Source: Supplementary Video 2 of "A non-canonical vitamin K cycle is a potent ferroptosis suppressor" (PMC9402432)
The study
The authors test whether naturally available vitamin compounds, including forms of vitamin K, affect ferroptosis, a non-apoptotic cell death marked by iron-dependent lipid peroxidation, in cultured cells and mice.

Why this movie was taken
It is one of a pair of live recordings of HT-1080 human fibrosarcoma cells. Here the cells received 3 µM menaquinone-4 (MK4, a form of vitamin K) 1 h before 0.5 µM RSL3, an inhibitor of the enzyme GPX4 that is used to induce ferroptosis. The companion movie shows cells given RSL3 without MK4. No fluorescent marker is described; imaging was on a Nanolive 3D Cell Explorer, a label-free microscope whose grey levels reflect refractive index (brighter is optically denser). Single greyscale panel with black side borders. The movie covers 0 to 8 h after RSL3 addition, at 37 °C and 5% CO2. Images were acquired every 1 min, but the interval between movie frames is not certain. No clock or scale bar is visible in the two frames checked.

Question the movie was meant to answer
How do HT-1080 cells look and behave over 8 h when exposed to RSL3 together with MK4?

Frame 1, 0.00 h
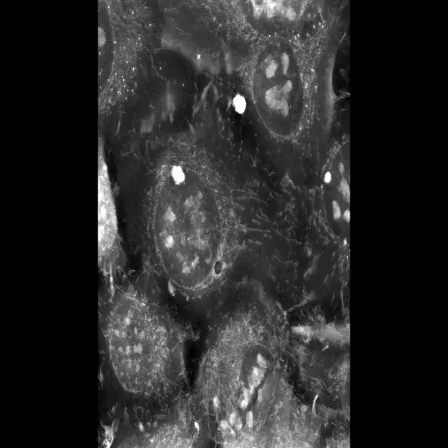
These HT-1080 fibrosarcoma cells have just met RSL3 after an hour with MK4, and they still look like a living, attached layer. Contrast comes from refractive index, so protein- and lipid-rich structures stand out. Nuclei keep smooth envelopes around dense nucleoli. In the spread cytoplasm of the central cell, separate thread-like bodies, most likely mitochondria, radiate outward, while finer granular material, probably ER and small vesicles, crowds around the nuclei. One low-index vacuole sits against the central nucleus, and a few very dense bodies are probably lipid-rich inclusions or attached debris. No cell is ballooning or has lost its contents.

Iron constantly drives peroxidation of the polyunsaturated phospholipids in these membranes. GPX4 normally uses glutathione to reduce the resulting lipid hydroperoxides to harmless alcohols. RSL3 disables that enzyme, so peroxidation can spread through the membranes until the plasma membrane fails, often with swelling. MK4 cannot restore GPX4, but its reduced hydroquinone form could trap lipid radicals and break the chain; in other work FSP1 carries out that reduction. The test is whether the cells keep their shape, mitochondrial threads and dense cytoplasm over the next 8 h. Intact cells now are only a baseline, since peroxidation has had no time to act.

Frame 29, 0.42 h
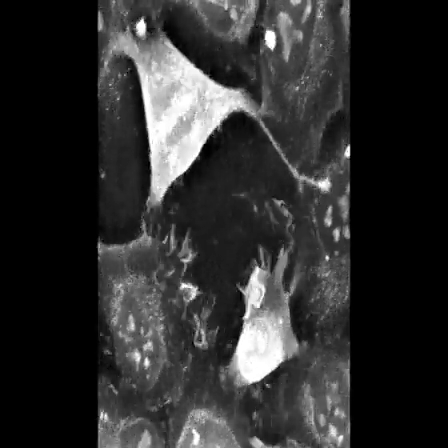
The central cell has pulled in its spread cytoplasm and is probably in mitosis. Its nuclear envelope and nucleoli fade from view first, by about 0.23 h, then its edges retract and its body becomes optically dense as the same protein mass packs into a smaller footprint. From about 0.39 h a denser band crosses it between two paler zones, probably chromosomes aligned in a metaphase plate with spindle halves on either side that exclude organelles. Its mitochondrial threads were drawn inward rather than visibly fragmenting, and a long retraction fibre still tethers it to a neighbour. Early ferroptotic injury could also make a cell contract, but the dense cytoplasm and absence of ballooning argue against membrane rupture so far; whether it divides will settle this.

Below it, two neighbours contract abruptly near 0.09 h and bare part of the substrate. One appears to thin again within minutes. The other, a compact cell with a clear nucleus and nucleoli, moves up toward the vacated space and has become dense, its ragged edge suggesting active protrusion or retraction. Nearby spread cells keep their nucleoli. This is too early to credit MK4 with protection.

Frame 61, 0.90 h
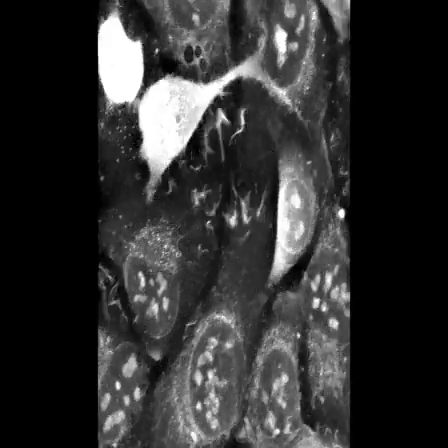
The rounded cell has divided, confirming mitosis rather than ferroptotic contraction. Its dense plate stays between the two paler spindle zones until about 0.57 h, and the zones draw closer as the body compacts. From 0.59 h a single paler midzone replaces the plate, probably as the chromosome sets part, a waist forms by about 0.63 h, and two bodies stand apart by 0.68 h. The daughters remain closely apposed, with a small paler link that is probably the intercellular bridge. The daughter fully in view keeps its mother's tethers, has broadened along one and is beginning to regain internal texture as it respreads.

Neighbours extend thin lamellae into the vacated space, their ruffles converging as the bare area shrinks. The second compact cell has elongated and thinned enough to reveal a smooth nuclear envelope and nucleoli, although it is still denser than its neighbours. A few low-index vacuoles have appeared in a neighbour, possibly macropinosomes.

Division, ruffling and respreading require working actin, energy supply and sealed membranes, so RSL3 has caused no visible lethal damage yet. MK4's contribution remains unproven.

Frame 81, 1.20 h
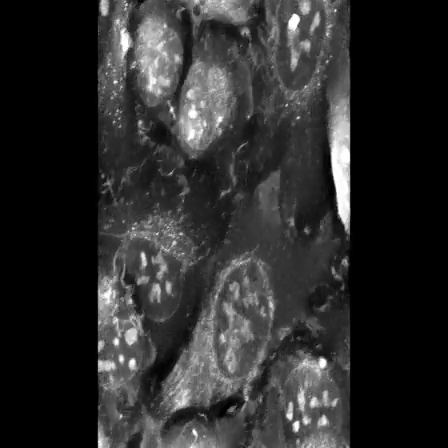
The two daughters are leaving mitosis and settling back onto the substrate. The one fully in view thins first and its long tether shrinks away; its sister stays dense until about 1.10 h, then flattens within minutes. As rounding tension relaxes and adhesions re-form, the same protein mass spreads over more area and density falls. Each daughter now has an oval, textured centre with dense bodies, probably a rebuilding nucleus with nucleoli re-forming. A small dense strand between them may be the remaining bridge, so I cannot call abscission.

The large cell below migrates into the vacated area behind a thin, ruffling lamella, then extends it sideways as the compact cell moves away. That compact cell becomes denser again as it goes; its nucleus was still visible early in this move, which fits contraction during migration better than rupture.

Mitotic exit and migration show that essential functions persist under RSL3. In the companion RSL3-only recording, cells of this age have pulled in but none in view has yet ballooned, so survival this early cannot be credited to MK4.

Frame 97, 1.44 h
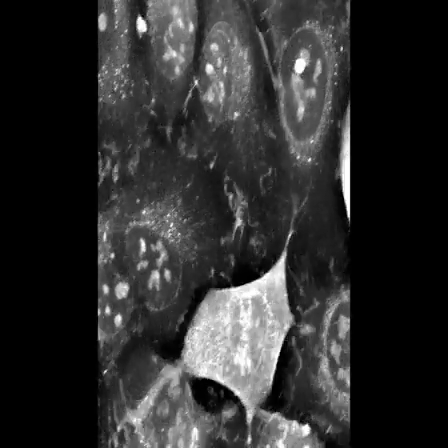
The large cell that was migrating into the gap now reverses course and is probably entering mitosis, the second cell here to do so. Its leading lamella withdraws first, while the nuclear envelope and dense intranuclear bodies are still visible. Those bodies then blur, and by about 1.37 h the envelope is lost from view. Only afterward does the body become sharply denser, its edges bowing inward between retraction fibres that still anchor it. This order matches the first mitosis: nuclear disassembly, loosening adhesions and rising actomyosin tension. Dense streaks along its middle could be condensing chromosomes or organelles around a spindle. Ferroptotic contraction remains possible until it divides, but there is no ballooning or loss of contents.

The earlier daughters keep flattening. The one fully in view now shows a smooth nuclear outline with distinct nucleoli, supporting completed nuclear reassembly. A thin strand persists near their boundary, so abscission is still unresolved.

Cell-cycle progression under RSL3 continues to argue against lethal peroxidation so far, but it does not isolate MK4's effect.

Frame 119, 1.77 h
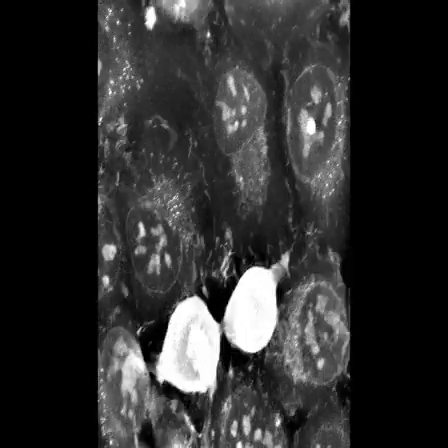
The second mitotic cell divides, settling the earlier doubt about ferroptotic contraction. Its chromosomes, still scattered streaks at 1.44 h, congress into a sharp, dense metaphase plate by 1.50 h, flanked by lower-index zones where the spindle probably excludes organelles, the same arrangement as in the first division. The plate persists to about 1.61 h while the body keeps rounding, then loosens at 1.67 h, probably early anaphase. The rest is fast: by 1.71 h two chromosome sets lie far apart with a furrow starting between them, and by 1.77 h two very dense daughters touch only at a narrow neck, probably the intercellular bridge. From the loss of the nuclear outline to anaphase takes about 20 min, much as in the first division.

An upper cell moves toward the division site with its perinuclear granules shifting ahead of its nucleus, suggesting polarised migration. Spindle checkpoint release, segregation and cytokinesis all proceed under RSL3 with MK4, and no cell in view has ruptured.

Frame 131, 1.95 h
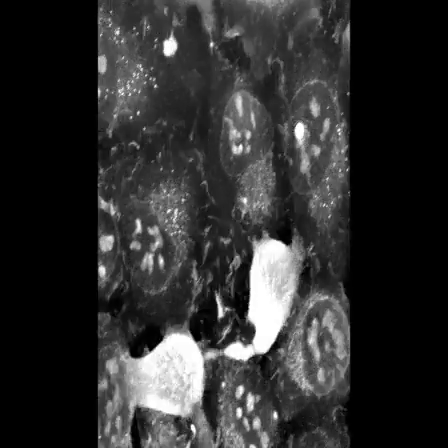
The second pair of daughters is pulling apart and beginning to respread, but they remain joined, so abscission is unfinished. Their narrow neck lengthens into a thin bridge between 1.80 and 1.86 h as each daughter moves away. By 1.89 h a dense bulge forms on it beside one daughter and then persists; it is probably cytoplasm caught in the bridge, since it looks too large to be the midbody alone.

One daughter elongates along its former tether, while its sister broadens against a neighbour. The sister's dense chromosome mass loses definition by about 1.83 h, giving way to a granular interior that suggests decondensation and returning organelles, although no nuclear envelope is visible yet. Both remain dense, so respreading is only starting. Neighbours' wavy, probably ruffling, margins work into the gap.

In a nearby interphase cell, one very dense body slides across the nucleus relative to the nucleoli, so it is probably a lipid-rich inclusion or attached particle. No cell in view ruptures.

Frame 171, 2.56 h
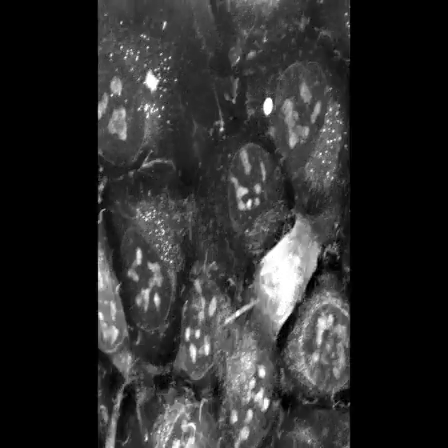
The second pair of daughters is completing mitotic exit at unequal speeds. The daughter that had broadened against its neighbour thins sharply by 2.15 h as adhesions probably re-form; several dense bodies, likely re-forming nucleoli, are visible by 2.06 h, and by 2.45 h a smooth nuclear outline encloses them. Its sister remains dense and becomes spindle-shaped, showing only faint nucleolus-like bodies from about 2.26 h. The first pair also respread out of step, so delay alone does not indicate injury; limited space among neighbours may contribute.

The bulge on their bridge merges toward the denser sister by about 2.15 h, supporting trapped cytoplasm. A thin, straight strand then lengthens between the sisters, probably the bridge under tension, although abscission is still unclear.

The upper cell's nucleus advances behind its perinuclear granules, supporting polarised migration. In the nearby interphase cell, the very dense body now lies outside the nuclear outline, ruling out a nucleolus. No visible cell ruptures, consistent with protection but not proof of MK4's role.

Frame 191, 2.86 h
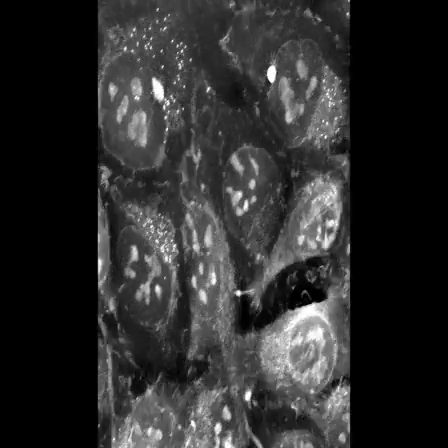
The slower daughter of the second division is finally flattening and rebuilding its interphase nucleus, so its long dense phase was delayed respreading rather than ferroptotic injury. It slides away from the cell below while staying dense to about 2.71 h, then thins within minutes; by 2.81 h separate nucleoli stand out, probably as adhesions re-form and spread the same mass. Its sister elongates into a narrow, polarised shape with distinct nucleoli. The strand joining them shortens and carries a compact dense spot near the sister, probably the midbody, but both ends still appear attached, so abscission remains unconfirmed.

The cell below pulls back its edge and becomes denser from about 2.75 h. A cell-free gap opens, holding curled remnants that are probably membrane left by retraction. Its nuclear envelope persists, so this could be migratory contraction or early mitotic rounding; injury is less likely without ballooning. No visible cell has ruptured, though that alone does not credit MK4.

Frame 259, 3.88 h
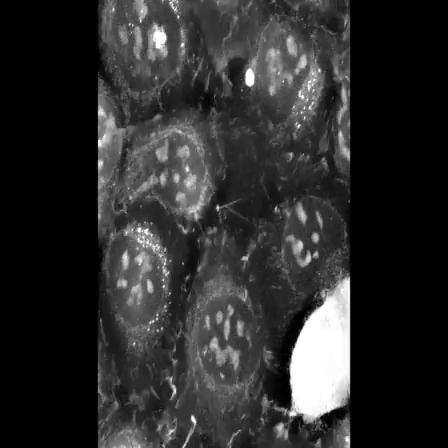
The dense cell that retracted earlier has now rounded up, probably entering mitosis. Its first contraction eased: it thinned by 3.53 h with nuclear outline and nucleoli still visible, so that phase fits migratory contraction. It draws in again by 3.71 h with its nucleus still outlined. Its cytoplasm then densifies within minutes around a nuclear region that stays recognisable to about 3.82 h, and from about 3.85 h it is a smooth, extremely dense body. In the two earlier mitoses the nucleus faded before the cell densified, so the order is different here; with its interior saturated, shrinkage from injury stays possible until it divides.

The central cell spreads a thin lamella into the gap, its granules fanning ahead of its nucleus, which follows. The elongated daughter migrates away, drawing out a long tail that is gone by 3.71 h, then broadens around an indented nucleus. The presumed midbody now lies between cells with fine strands no longer clearly reaching the other sister, suggesting abscission. Another cell flattens beside the dense one. No rupture is visible almost 4 h after RSL3.

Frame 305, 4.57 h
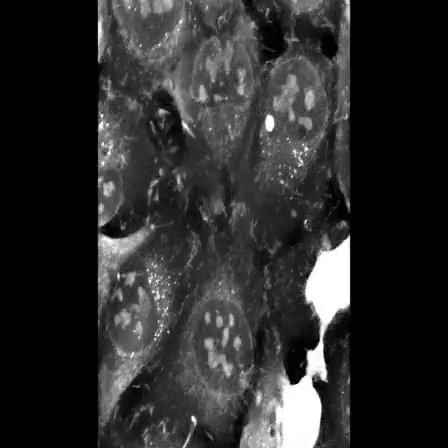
The very dense cell has divided, the third division here, so its compaction was mitotic rounding rather than injury. It stays one smooth body through 4.36 h, held by retraction fibres, then elongates and pinches at about 4.38 to 4.41 h, and two bodies joined only by fine strands have replaced it by 4.45 h. Full rounding therefore lasted about 30 min, longer than the roughly 20 min from nuclear loss to anaphase in the first two divisions, while separation took about 5 min. This is expected if the spindle checkpoint sets the delay and anaphase and furrowing then run quickly; the interior is too dense to show chromosomes. By 4.57 h a thicker neck with a knot joins the daughters, probably cytoplasm along the bridge, like the bulge after the second division.

The daughter with the indented nucleus migrates away, its dense tail stretching into a tether that largely retracts. A gap with curled remnants opens behind it, then narrows as another cell enters, granules ahead of its nucleus. The presumed midbody is no longer distinguishable.

No visible cell ruptures. In the companion RSL3-only recording, by this time cells have ballooned and at least two have lost their contents, which supports protection by MK4.

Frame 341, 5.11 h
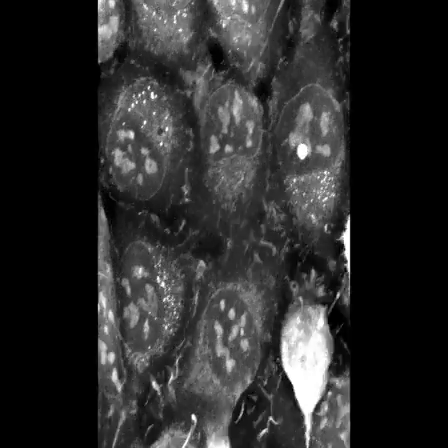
The third pair of daughters separates, and the one fully in view begins respreading in a polarised way. Their thick neck thins from 4.66 h, and its knot is absorbed into the link on this daughter's side by 4.84 h, supporting trapped cytoplasm as in the second division. Ruffles form at its front by 5.02 h, and density falls there first; by 5.11 h texture returns to most of the body while the opposite end tapers into a tail. Adhesions are probably re-forming at the front. A fine strand still reaches toward the sister, so abscission is unresolved.

The cell entering the remnant-filled gap fills it. The central cell and its neighbour advance toward the division site, granules ahead of nuclei whose envelopes flatten on that side, perhaps against the centrosome-Golgi region. The neighbour's very dense body slides back over its nucleus, again behaving like an inclusion or attached particle.

No visible cell balloons or ruptures after 5 h of RSL3, whereas most cells in the RSL3-only recording are swollen or collapsed by then.

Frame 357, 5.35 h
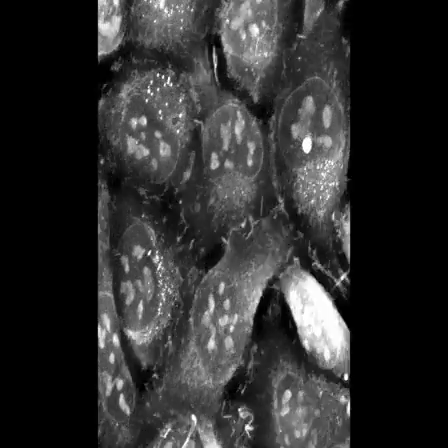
The daughter of the third division reorganises as it exits mitosis: it thins, then contracts again, so its respreading is not steady. Its front thins and widens to about 5.19 h while its tail shortens and thickens, then draws into the body by 5.28 h, probably as rear adhesions let go and actomyosin pulls the cytoplasm forward. Several dense bodies show inside at 5.23 to 5.28 h, probably re-forming nucleoli. The cell then loses its frontal ruffles, swings away from its neighbour and is a smooth, dense spindle by 5.35 h. Earlier daughters and migrating cells here also passed through reversible dense phases, so contraction is more likely than injury, though only renewed spreading would show that. The strand toward its sister no longer clearly meets it, which hints at abscission.

The neighbour beside it pushes a broad ruffling lamella forward, then narrows behind it with concave, taut-looking sides. An upper cell also contracts as it advances, its margin sharpening. No visible cell balloons or ruptures.

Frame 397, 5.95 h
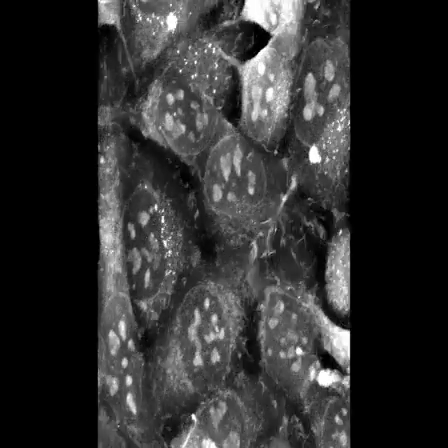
The third-division daughter stays contracted but moves away, so its density fits active migration better than ferroptotic injury. It stretches from about 5.55 h, its rear still held beside the ruffling neighbour, then slides largely out of view. The rear tapers and thins into a tail by 5.85 h, probably as adhesions yield to actomyosin pull. Renewed spreading, the test I set earlier, is not seen.

The cell below takes over its space: a thin lamella enters first, by 5.46 h, and the nucleus follows, nucleoli distinct, into the vacated site by 5.95 h. The neighbour meanwhile withdraws its broad lamella and rounds out around an intact nucleus, leaving strands where the margins had met.

The upper cell becomes denser mainly after 5.65 h, while gaps with taut, concave borders open beside it. Its nucleoli remain clear, so contractile tension is likelier than mitosis or rupture. No visible cell balloons or loses its contents near 6 h.

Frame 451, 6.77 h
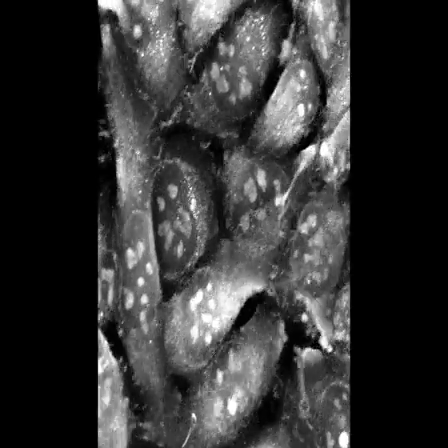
The layer keeps remodelling by crawling and contraction almost 7 h after RSL3, with no new division and no rupture in view. The lower cell beside the remnant-filled gap advances into it, its nucleus settling there by about 6.36 h. Near the contracted upper cell, a neighbour pushes its granules into the open space first and its nucleus follows by 6.63 h, again fitting polarised migration.

The cell at the lower centre becomes dense after 6.23 h. Its border turns concave as a gap opens against the cell below, which had advanced into the contact zone. Its nucleoli stay sharp. The first two mitotic cells lost theirs before densifying, but the third densified while its nucleus was still visible, so actomyosin contraction and early mitotic rounding are both possible. The upper cell also stays dense with clear nucleoli, but slides past its neighbour as their tether disappears, supporting contractile migration.

The cell carrying the very dense body is drawn out beside the central cell, leaving a taut strip, probably a retracting tail. Such force generation is hard to reconcile with failing membranes, and most cells in the RSL3-only recording are ballooned or collapsed by this time.

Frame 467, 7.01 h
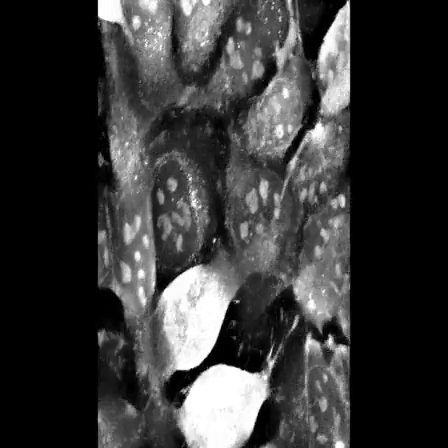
Two neighbouring cells at the lower centre round up almost together, probably entering mitosis. The upper one, already dense, keeps clear nucleoli to about 6.87 h; they blur by 6.90 h and are lost by 6.93 h as its body compacts. The lower one densifies from about 6.84 h and pulls away, leaving retraction fibres; most of its nucleoli fade by about 6.92 h, although one dense body remains to about 6.95 h. Both therefore grow dense while nuclear bodies are still visible, as the third mitotic cell did before it divided, so mitosis is now likelier than simple contraction. Density could mask nucleoli, however, and synchronous ferroptotic shrinkage remains possible until they divide. They might be sisters from a division before the movie, sharing cell-cycle timing.

A thin lamella from above enters the gap between them from 6.89 h. The contracted upper cell thins while its nucleoli stay clear, supporting reversible contraction, as another cell near the upper edge becomes dense with nucleoli still visible. No visible cell balloons or ruptures 7 h into RSL3.

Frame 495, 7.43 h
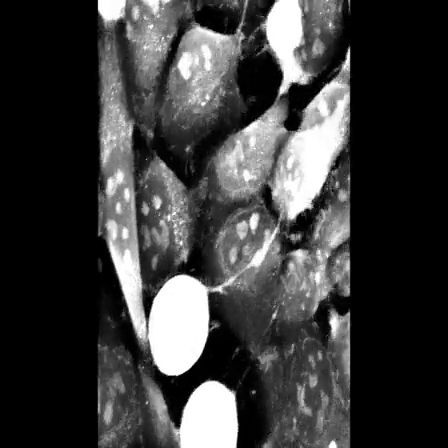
The two neighbouring cells complete their rounding but do not yet divide, so mitosis remains probable rather than proven. By 7.14 h both are smooth, saturated bodies, probably under rising cortical tension; the upper one loses its thin skirt, and a tether still anchors it. About half an hour has passed since their nucleoli were lost, which is close to the third division's course from nuclear loss to elongation and longer than the roughly 20 min of the first two. The smooth outline shows no blebbing or ballooning, though density hides any chromosomes.

Above them the layer loosens under contraction. A gap opens by 7.14 h, and an upper cell extends a thin lamella into it, granules ahead of its nucleus. The central cell's lamella retreats to concave edges. To its right, a neighbour densifies steadily from 7.22 h with nucleoli still visible, so contraction or early rounding are both possible. A very dense cell pushes in from the upper edge, and the elongated cell on the left draws its rear into a dense, tapering tail. No visible cell ruptures, but several are now dense at once, so late injury needs watching.

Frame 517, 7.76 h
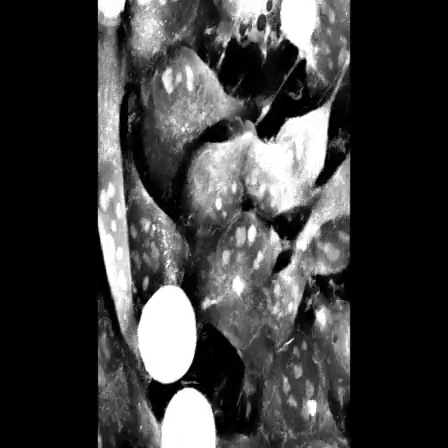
The two round cells are still held before division, if this is mitosis. About 50 min after their nucleoli vanished, they stay smooth and saturated, now longer than any completed mitosis here took from nuclear loss to separation (roughly 20 to 35 min). In other human cell lines mitosis takes less than an hour and varies little (PMC5077699), so a delay is becoming likely. They neither bleb nor swell, so ferroptotic shrinkage is unsupported, though not excluded. The strand I described as anchoring the upper one loses its far attachment and gathers into a dense bead over the neighbouring cell, probably recoiling membrane and cytoplasm.

The dense cell right of the central cell shortens, its long upper end pulling back to a taut fibre. Some nucleoli remain discernible, favouring contraction or early rounding. The very dense upper cell's tail thins into a tether as the gap widens, and the large cell to its left pushes a lamella toward it.

A cell at the upper edge throws out curled ruffles, then shows low-index vacuoles from about 7.56 h, probably macropinosomes; early injury is possible. No visible cell has ruptured.

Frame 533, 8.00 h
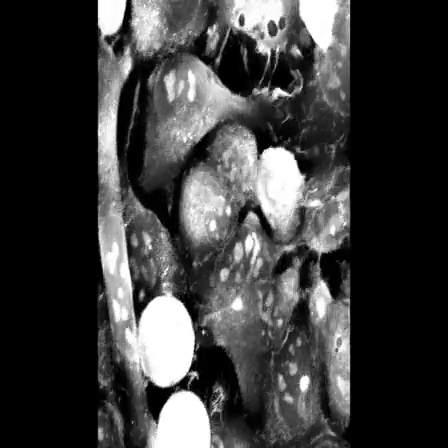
The layer reaches 8 h after RSL3 still crawling and contracting, with no cell in view ballooning or losing its contents. The dense cell right of the central cell was probably two overlapping cells, so I misread it as one. Its upper fibre is gone by 7.80 h, and a very compact body then resolves beside a paler cell with nucleoli. Those persistent nucleoli argue against a fresh division. The paler cell thins and spreads upward, while the compact one pushes a thin skirt into the gap below from about 7.92 h. Thin, ruffled lamellae also occupy the space to its right, and the large upper cell extends a tapered protrusion.

The two round cells remain undivided just over an hour after losing nucleoli, about twice the third division's course and three times the first two. A mitotic delay or arrest is the likelier reading, since they neither bleb nor swell, but shrinkage cannot be excluded. The vacuolated upper cell keeps a few larger vacuoles, so mild injury is also possible.

In the companion RSL3-only recording, cells retract, swell and begin to lose their contents from about 2.5 h, and nearly all in view are ballooned or collapsed by 8 h. Against that, three completed divisions and sustained motility support MK4 limiting ferroptosis despite GPX4 inhibition. The radical-trapping mechanism is not visible here.

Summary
GPX4 normally detoxifies lipid hydroperoxides; when RSL3 blocks it, iron-driven peroxidation can spread until membranes fail. In other work, FSP1 reduces MK4 to a hydroquinone that limits lipid peroxidation (PMC9708954). In this movie the HT-1080 cells keep functioning. Three divisions finish, with daughters apart by about 0.68, 1.77 and 4.45 h. In the first two, nuclear structure fades before the cell densifies, a dense metaphase plate forms between paler spindle zones, and anaphase follows about 20 min after nuclear loss. In the third, the cell densifies while its nucleus is still visible and stays fully round for about 30 min. Daughters from the first two rebuild nuclei and flatten; the one third-division daughter followed thins, then contracts and crawls away. Between divisions, cells migrate with lamellae leading, perinuclear granules usually ahead of the nucleus and tails retracting behind, so gaps open and refill. From about 5.7 h more cells become contracted and dense, mostly with nucleoli still clear. Two neighbours round up near 7 h and remain undivided at 8 h. No cell in view balloons or loses its contents.

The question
Largely answered. With RSL3 and MK4, the visible cells stay attached or rounded but intact, migrate, divide and show no lytic ferroptosis over 8 h. The frames at 0.00 and 3.88 h show spread cells with clear nuclei and nucleoli, 1.77 h shows freshly separated daughters, and 6.77 h shows a crowded, more contracted but intact layer. The companion RSL3-only movie looks very different: cells pull in by about 1 h, their cytoplasm becomes vacuolated by about 2 h, and they then swell around shrinking, dense nuclei. Individual cells lose their contents from about 2.5 h, no division is apparent, and nearly all in view are ballooned or collapsed by 8 h. The contrast supports protection by MK4, although each condition is one small field and there is no MK4-only or vehicle recording. Late injury is not excluded with MK4: at 8.00 h several cells are dense, two are round and undivided, and one is vacuolated. Lipid peroxidation is not measured.

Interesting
First, the late round pair stays undivided for just over an hour after losing nucleoli, two to three times longer than the completed mitoses here, whereas in other human cell lines mitosis takes less than an hour and varies little (PMC5077699). Becoming dense before nucleoli vanish also happened in the third mitosis, so it does not argue against division. I favour mitotic delay or arrest, perhaps in sisters, with moderate confidence; longer imaging with a histone marker and a death dye would decide.

Second, the layer grows denser and more contracted after about 5.7 h, and one upper cell holds low-index vacuoles from about 7.56 h. This is unlike the swelling and clearing seen with RSL3 alone. Crowding, imaging stress or residual peroxidation could explain it; confidence in any one cause is low. MK4-only and vehicle controls, a lipid-peroxidation probe, dextran uptake and added liproxstatin-1 would separate them.

Third, sisters respread at different speeds after the first two divisions, clearest between 1.95 and 2.86 h. Unequal adhesion or free space is probable; the difference itself is clear, but in only two pairs. Micropatterned substrates with a paxillin reporter, with and without RSL3, could test this.

